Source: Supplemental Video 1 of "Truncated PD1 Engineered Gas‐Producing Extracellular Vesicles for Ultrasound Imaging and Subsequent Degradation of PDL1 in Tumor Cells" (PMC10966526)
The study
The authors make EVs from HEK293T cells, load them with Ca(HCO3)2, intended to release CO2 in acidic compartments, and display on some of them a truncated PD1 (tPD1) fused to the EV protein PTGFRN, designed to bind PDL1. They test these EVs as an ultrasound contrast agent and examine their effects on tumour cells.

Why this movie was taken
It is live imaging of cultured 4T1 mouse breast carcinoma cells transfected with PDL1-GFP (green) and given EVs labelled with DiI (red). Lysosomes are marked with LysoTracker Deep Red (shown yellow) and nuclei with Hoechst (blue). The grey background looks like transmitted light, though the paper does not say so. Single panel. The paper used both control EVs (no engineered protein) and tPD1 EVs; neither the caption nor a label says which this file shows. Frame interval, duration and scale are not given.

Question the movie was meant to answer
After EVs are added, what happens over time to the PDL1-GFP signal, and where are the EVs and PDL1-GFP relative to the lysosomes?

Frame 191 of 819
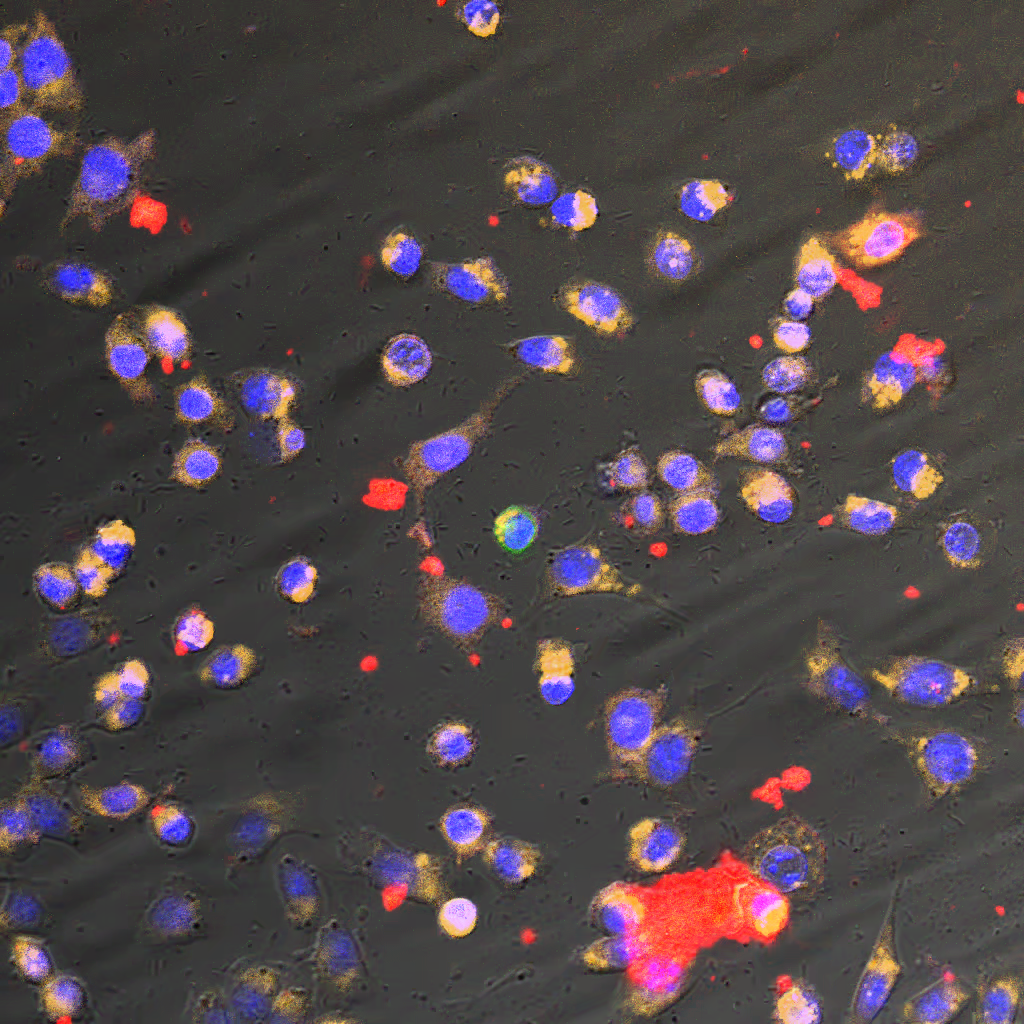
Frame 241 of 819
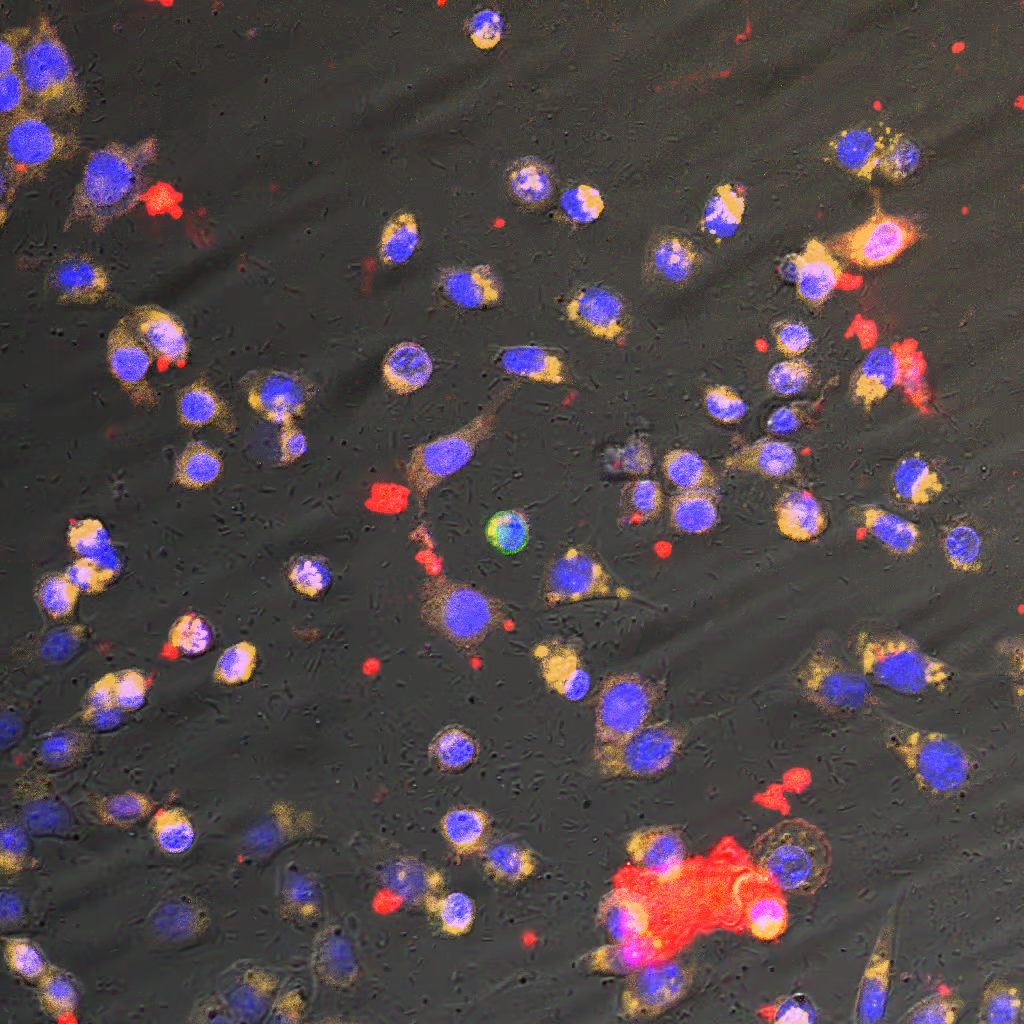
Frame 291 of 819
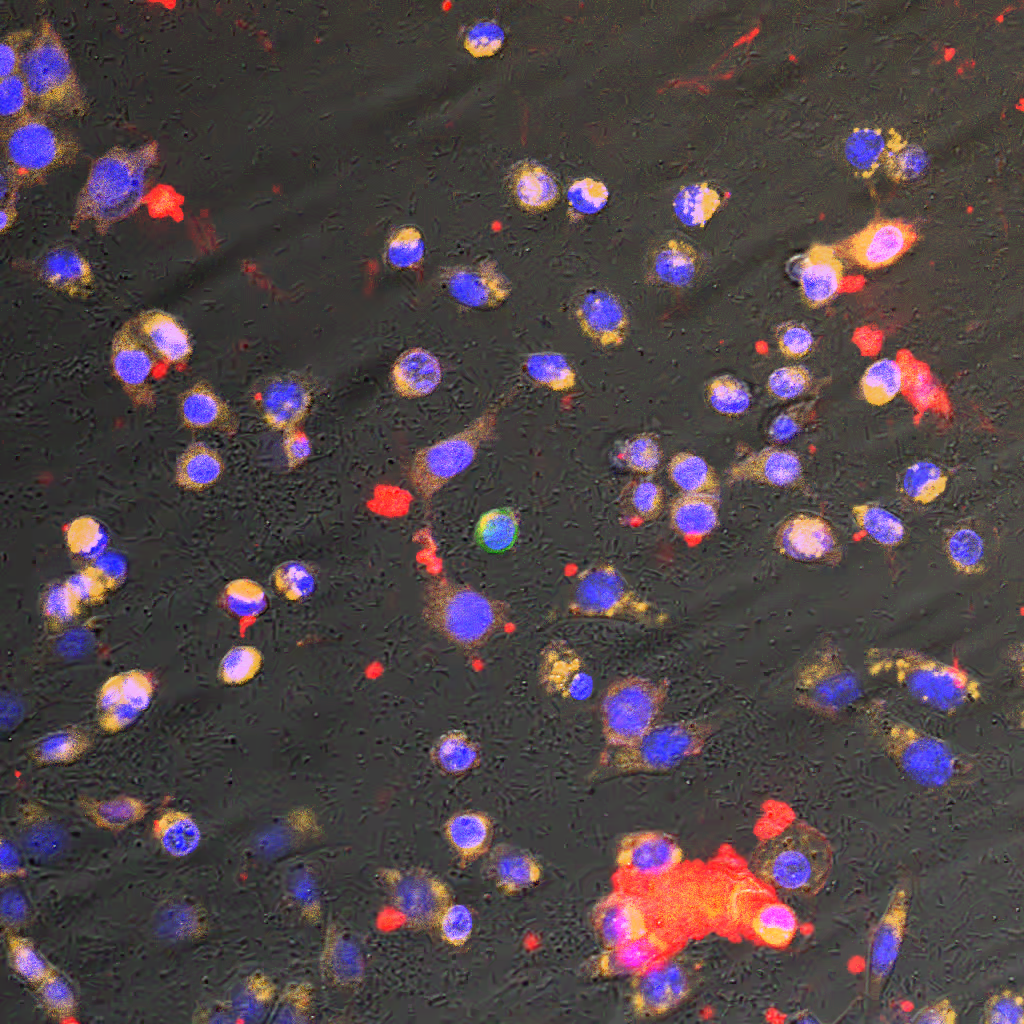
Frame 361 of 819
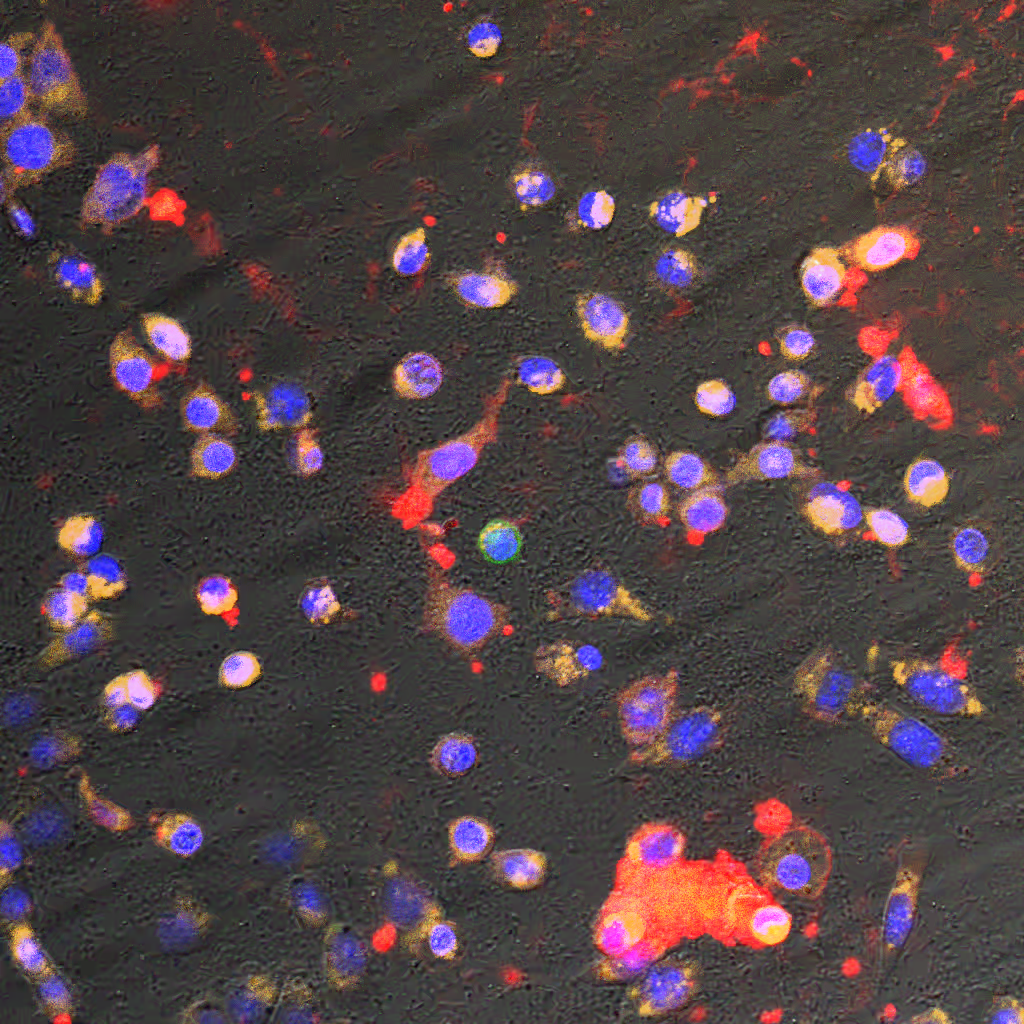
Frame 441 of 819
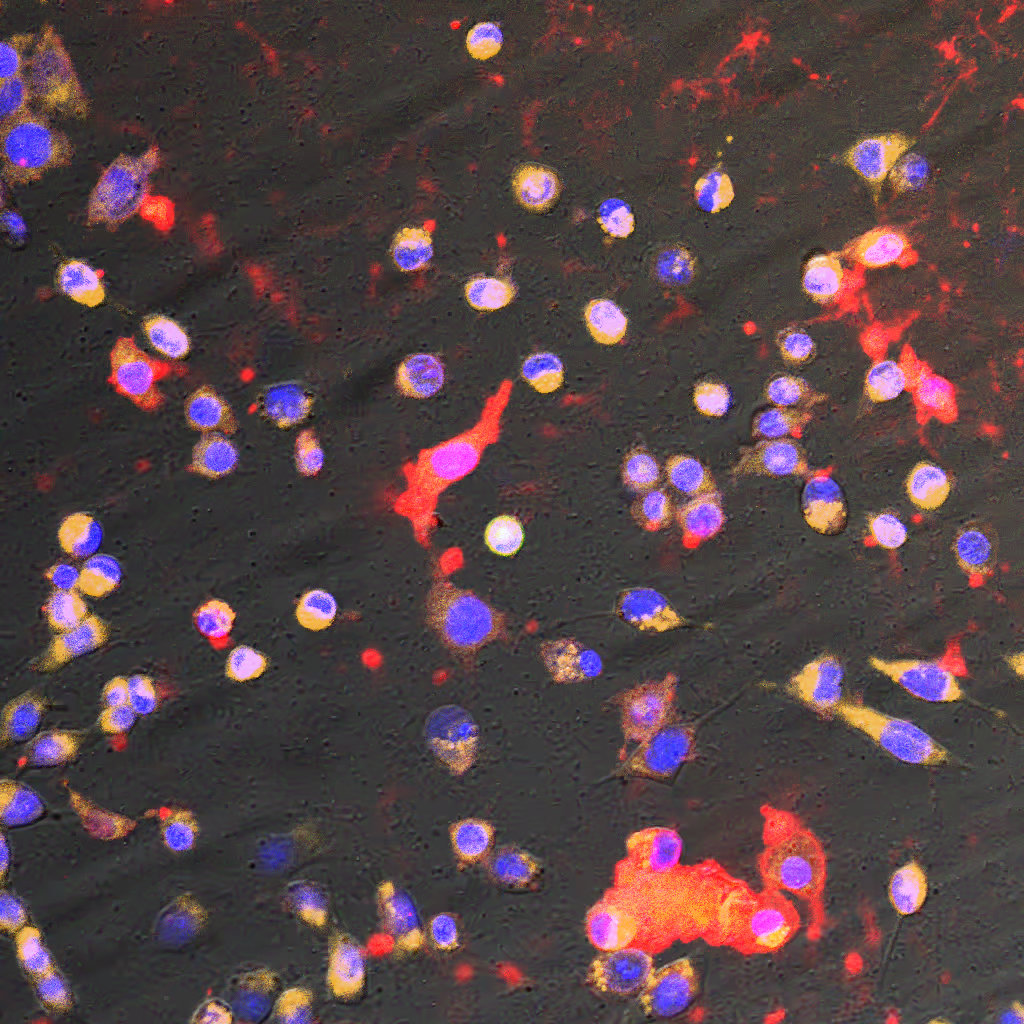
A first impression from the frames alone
A mostly cell-free EV/dye aggregate acquires LysoTracker-channel signal. Seen: the aggregate has only flecks of LysoTracker-channel signal at frame 1 and looks mostly pure DiI while tilted or blurred (24-187). By 191, when it lies flat and in focus, it shows DiI plus LysoTracker-channel signal across much of its area, and keeps it to the end. Most smaller clumps stay DiI-only. Known: LysoTracker is a lipophilic weak base and can partition into lipid or protein as well as acidic lumens. Inference: the aggregate may bind LysoTracker, hold acidic interiors, or bleed through because it is thick. In any of these cases, DiI-LysoTracker overlap can arise without delivery to a lysosome, which bears directly on the movie's question.

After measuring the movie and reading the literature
Vesicle clump slowly picks up lysosome dye signal
One large clump of dye-labelled vesicles among tumour cells slowly gained signal in the lysosome-dye channel although its middle showed no cell nuclei; a staining or optical artefact is the likeliest cause but was not tested, and bacteria-like rods were overgrowing the dish at the time.

Tests that would settle the cause (single-dye controls, unclipped channels, z-sections, a drug that abolishes acidity) cannot be run on this file. What follows is one large clump (1 of 1), its time course, and a ranked guess.

The clump of DiI-labelled vesicles really changes colour. Green minus blue in its nucleus-free core goes from 8 at frame 183 to 23 at 243, 50 at 383, a plateau, and 63 at 643. The reader's timing needs correcting: the jump at 187-193 is partly a return to focus, and in-focus frames 1-23 already had 13-20. The rise after 203, when the clump is nearly still and sharp, is robust. It is strongest in the middle. Cells with bright lysosomes sit on the rim, so only the core is cell-free as far as nuclei show.

Of five free smaller clumps, four stay red and one rises modestly, from 15 to 32, also brightest in its middle. That exception fits either dye uptake or leakage growing with thickness. Against simple leakage, a cell flooded with DiI and the thin DiI carpet do not turn orange. But DiI is clipped over the core. Against transfer from cells, cell yellow partly recovers by 453 while the clump stays bright. I put slow non-specific uptake at about 42% and crosstalk at 38%; either is an artefact. Video 2's clumps stay red, under a weaker LysoTracker display.

A by-product matters more. Dark rods that look like bacteria multiply from about frame 187, from a baseline of 98 to over 600 counts per 100,000 background pixels near 355, doubling about every 2.5 time points in the fitted window. Video 2 shows no such rise. The cells match the Gp-EV-None row of Figure 6G, whose later panels resemble frames near 251 and 371. So at least this one control field appears contaminated during the figure's later time points. Identity is inferred from shape and multiplication, with no culture or stain; other replicates behind Figure 6H cannot be judged.

The figure crop omits the aggregate, and I found no mention of it in the passages read. The nearest paper opened, PMC9618187, already warns that saturation, slice thickness and bleed-through bias LysoTracker overlap. What is added is one example in a vesicle clump. DiI-LysoTracker overlap in this movie alone should not be read as lysosomal delivery.

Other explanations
(a) DiI bleed-through or far-red crosstalk scaling with dye thickness, about 38%. For: centre-high profile in the aggregate and in the one compact small clump that also yellowed; the aggregate is the largest DiI object; DiI dequenching could raise it with time (aggregation quenching reported in PMC10100391). Against: no slope in the thin DiI carpet (G-B 8.2-9.5 over R-B 20-190 at frame 363), none in a DiI-flooded cell; clump area grew while signal rose. Not excluded, because DiI is clipped.

(b) Cells or debris above, below or in the clump, about 10%. For: rim cells with bright lysosomes, a crescent at the right end, late pink spots. Against: fine uniform speckle, no nucleus in the core.

(c) Bacteria in the clump, or acidity from them, about 6%. For: rod counts and clump signal rise together over 193-363 (r = 0.98). Against: both are monotonic and their step-to-step changes correlate only 0.19; the second clump was already at 25 by frame 183, before the rod bloom; background rods are not orange.

(d) Acidic EV lumens or an extracellular lysosomal synapse, about 4%. Against: bicarbonate cargo; signal not confined to cell contacts. Acidity untested.

(e) Focus or tilt alone: rejected for the rise after 203; contributes to the 187-193 step.

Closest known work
Nearest: PMC9618187 (opened by keyword), pitfalls in nanoparticle-lysosome colocalisation with LysoTracker: slice thickness, saturation and bleed-through bias overlap. Same: overlap that is not delivery. Differs: silica particles in macrophages. What is left as new is only a single example of LysoTracker-channel signal building up over time in an extracellular DiI-EV clump.

PMC12087298 (opened): PKH26 forms non-specific particles with protein; no LysoTracker result in the passages read. PMC5699187 (opened): lipophilic dye transfer without EVs; same limit. PMC10100391 (opened): DiI aggregates and quenches in physiological salt. PMC4813320 (opened): macrophages acidify parts of extracellular LDL aggregates at contact sites; differs in cell type and pattern.

I found no paper with this exact case in 8 searches of titles and abstracts, which is a limited search.

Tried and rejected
Focus or tilt as the whole cause: rejected after 203. Global colour drift: background G-B is about 2 to frame 400, then negative as blue haze rises, opposite in sign. A first track of a very small clump failed (wrong start point) and the 'NE cell' saturated pixels overlap the aggregate before 440; neither is used. The pooled small-clump curve rises after about 440 (15 to 40-60); DiI-covered cells enter that mask, so it is not clean evidence either way. Rod counter includes debris and DIC texture (baseline about 98 per 1e5 px) and falls after 363; rods are plain by eye from about 187 to 361, and video 2 shows no such rise. Rod-signal correlation is not used as evidence of cause.

